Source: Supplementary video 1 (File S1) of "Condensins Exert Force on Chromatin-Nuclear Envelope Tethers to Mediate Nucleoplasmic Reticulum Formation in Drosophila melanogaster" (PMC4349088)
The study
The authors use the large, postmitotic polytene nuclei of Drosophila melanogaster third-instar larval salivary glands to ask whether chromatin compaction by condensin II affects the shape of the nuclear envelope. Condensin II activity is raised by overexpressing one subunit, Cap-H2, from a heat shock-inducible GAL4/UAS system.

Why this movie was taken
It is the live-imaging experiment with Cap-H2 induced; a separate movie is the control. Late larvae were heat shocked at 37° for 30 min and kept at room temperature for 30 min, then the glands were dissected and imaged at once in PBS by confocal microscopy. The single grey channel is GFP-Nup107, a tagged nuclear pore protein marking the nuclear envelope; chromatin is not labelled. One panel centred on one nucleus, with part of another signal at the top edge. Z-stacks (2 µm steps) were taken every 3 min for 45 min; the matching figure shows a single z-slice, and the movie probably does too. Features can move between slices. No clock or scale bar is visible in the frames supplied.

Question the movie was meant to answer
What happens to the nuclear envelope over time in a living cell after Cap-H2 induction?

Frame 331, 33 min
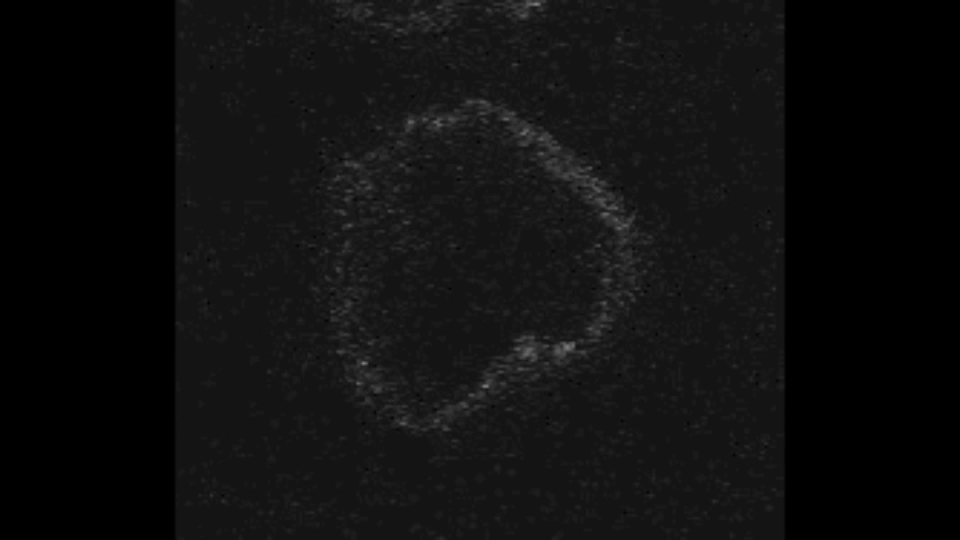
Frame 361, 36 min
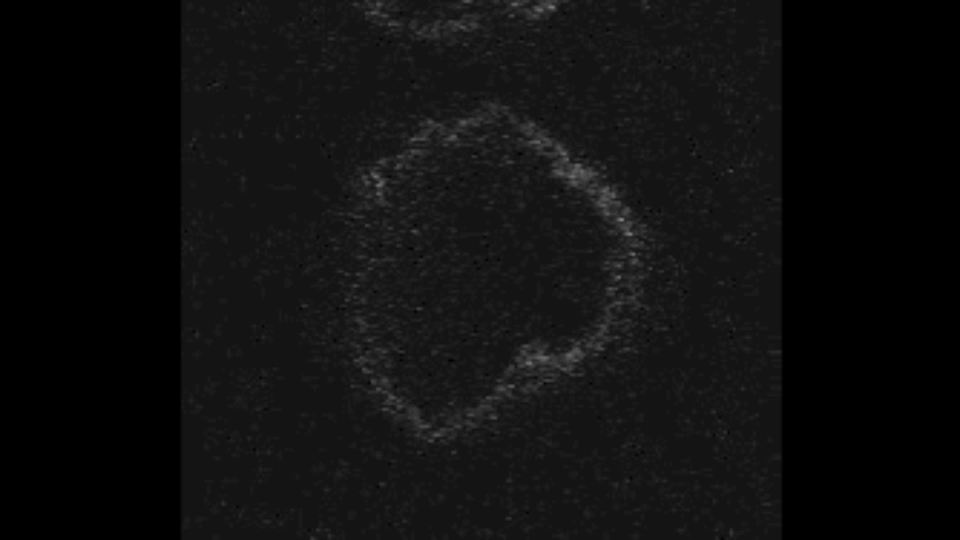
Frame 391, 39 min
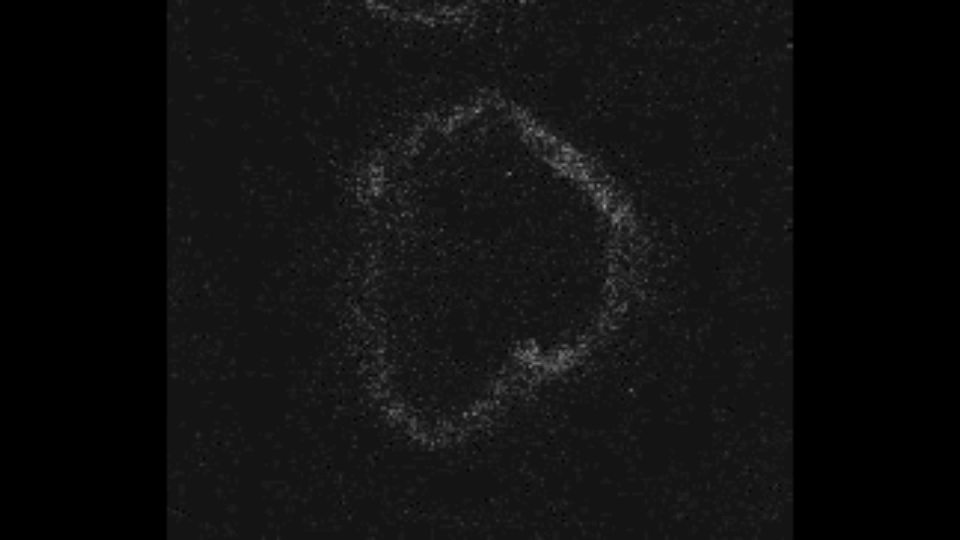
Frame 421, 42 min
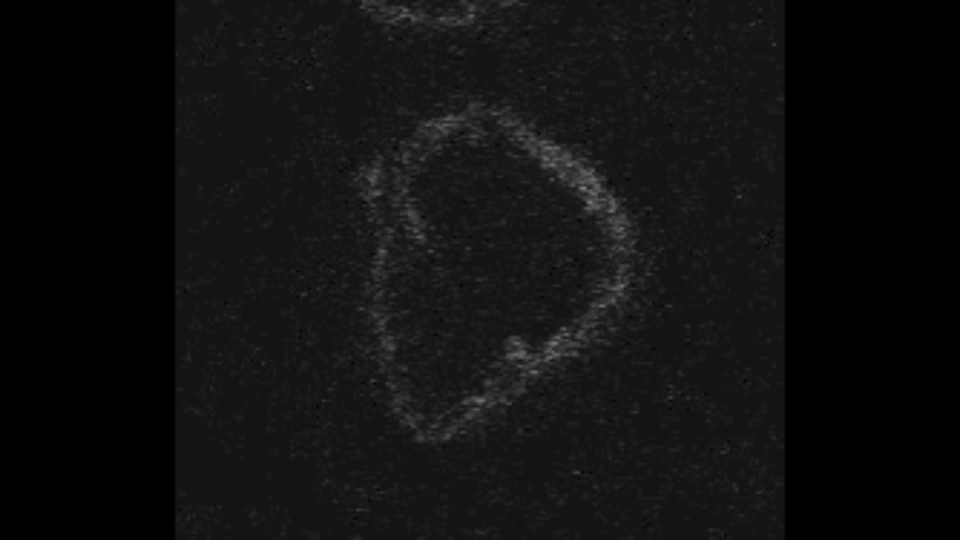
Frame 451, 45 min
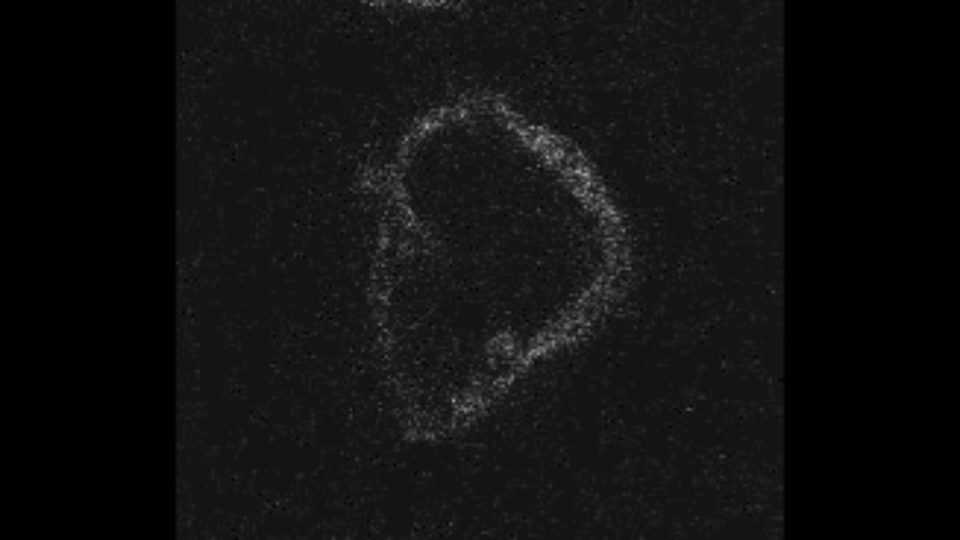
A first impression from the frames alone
The second fold enters as a one-sided overlapping flap beside a Nup107 spot already present, not as a symmetric dent. Frames: a Nup107 spot marks this corner at 36 and 39 min. At 42 min the rim of the rounded end curves smoothly past the corner and runs into the nucleus as a strand, while a separate outer layer begins at the spot and continues along the side. Both remain at 45 min. Inference: the two layers look like a tucked pleat, with the spot as its outer lip and a cytoplasmic cleft between. A point pull would more readily give a cone with two equal walls, so sideways compression of slack envelope deserves testing alongside tethering. It rests on two time points, and an oblique cut could hide the other wall.

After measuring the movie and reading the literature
Late double-layered fold in one fly nucleus
In one Cap-H2-induced fly nucleus an inward strand of nuclear envelope lies beside an outer layer at the last two of 16 time points, but a single optical slice cannot tell a one-sided tuck from an ordinary double-walled fold or a pulled-in cone, and a similar-looking overlap appears briefly in the one control nucleus examined.

What could not be shown comes first. Late z-stacks would decide whether this fold is a sheet, tube or cone; only the time-0 stack is published. A uniform two-ridge detector did not work: strict, it missed the visible 45 min fold and found no control time point; loose, it fired in every main image. The finding is one fold in one nucleus at 2 of 16 time points.

What is seen: a Nup107 spot stands out in this corner from 36 min, and at 42 and 45 min an inner strand and an outer layer run side by side, well above nucleoplasm.

The first reader's finer geometry is not established. At 42 min the outer layer bends toward the strand, with equally weak bridges to strand and spot. At 45 min it meets the strand, the spot is a lump outside the junction, and the strand's end is forked. The gap appears open toward the nucleoplasm; it cannot also open to cytoplasm at the spot unless the envelope is broken or a wall is unseen (inference). 'One-sided' is unproven.

The one control nucleus profiled offers a similar-looking overlap, clearest at 12 and 21 min of 7 profiled time points. This suggests, but does not prove, that such overlap needs no Cap-H2 induction. The second induced nucleus has only a coarse indentation.

The induced section shrinks 23% overall while the control section grows about 11%. This fits slack envelope, but most shrinkage came before 21 min, and an equal 6-9 min step made no such fold. The measure is one slice with a changing crop, and the live control lacked heat shock. Volume loss, slackness and Cap-H2 as cause are untested.

Tether pulling (Figure 9) remains open: a cone's second wall may be unresolved, and the strand is brighter than its neighbours, though the upper rim is brighter still.

The source paper prints the strand in Figure 7 but marks only the opposite bud; passages read do not discuss it, and folds were excluded from counts. Figures S6, S7 and S8 were also opened. Folding of excess envelope is known in other nuclei.

Judgement: ordinary slack-envelope fold about 50%, tether pull 30%, pleat with the spot as lip 10%, slice change alone 10%. What remains new is a description of one unremarked fold.

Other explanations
1. Chromatin-tether pull making a cone or sheet whose second wall is unresolved or out of slice (authors' model, Figure 9): about 30%. For: Cap-H2 was induced; forked strand end at 45 min; strand integrated signal 497 against 353-380 in outer wall, lower wall and side rim at 42 min, and 588 against 411-490 at 45 min, as two collapsed walls might give. Against: the upper rim is brighter still (573, 742), so brightness does not count walls; chromatin is not labelled, so attachment is untested.

2. One-sided pleat with a cytoplasmic cleft and the spot as outer lip (first reader): about 10%. For: smooth passage of rim into strand and a separate spot at 42 min. Against: a gap cannot open both to cytoplasm and to nucleoplasm unless the envelope is broken or a wall is unseen; at 45 min the spot is outside the junction. Untested: a cytoplasmic or ER-lumen marker.

3. Change of z-plane only, no new fold at 42 min: about 10%. For: 2 um steps and the authors' warning that features move between slices. Against: the strand persists at 45 min.

A separate nucleus is unlikely: the strand is continuous with the rim.

PBS or heat shock may drive the shrinkage instead of Cap-H2; the live control had no heat shock.

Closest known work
Nearest: PMC4349088 (source, passages opened). Same nucleus and images; reports inward budding and explains it by tethers. What is left as new is only a description of the unremarked second fold in 1 nucleus.

PMC9243388 (opened, passages): distinguishes nuclear folds from tubular nucleoplasmic reticulum, discusses pulling-in and pushing-in, and cites the source paper. Same alternatives; no live flap analysis in the passages read.

PMC10308086 (opened, passages): excess lamina area stored as folds and wrinkles. Same slack-envelope idea; mammalian nuclei and modelling.

PMC13650492 (opened, passages): dynamic reversible wrinkles by passive folding of excess area; notes that wrinkles can form with little volume change, and cites volume-loss wrinkling in fly eggs (Jackson 2023, not opened). Same idea, human epithelial cells, no condensin.

PMC4197639 (opening only): condensins and nuclear architecture.

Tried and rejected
Two-ridge detector over all three movies: strict setting 1 of 16 main, 0 of 16 control, 2 of 14 File S3; a setting with added position constraint 0, 0 and 2; loosened 11 of 16, 0 of 16, 5 of 14, then 16 of 16, 2 of 16, 10 of 14. Rejected, because it misses the visible 45 min fold or fires where none is seen; the main movie is noisier.

Averaging within a time point: no gain, frames are copies. Brightness to count walls: rejected, upper rim is brighter. Path connectivity: undecided at 42 min; at 45 min paths share the junction (nucleoplasm controls 20.7-23.9). Wedge brightness (28.0-29.4) as cytoplasm or nucleoplasm: contaminated by both walls. Area trend in File S3: 98,653-121,126 px, too noisy. Literature search for fly egg wrinkling: not returned.

Withdrawn from my first version: that shrinkage was sharpest when the fold appeared, and that the control shows the same motif without qualification.

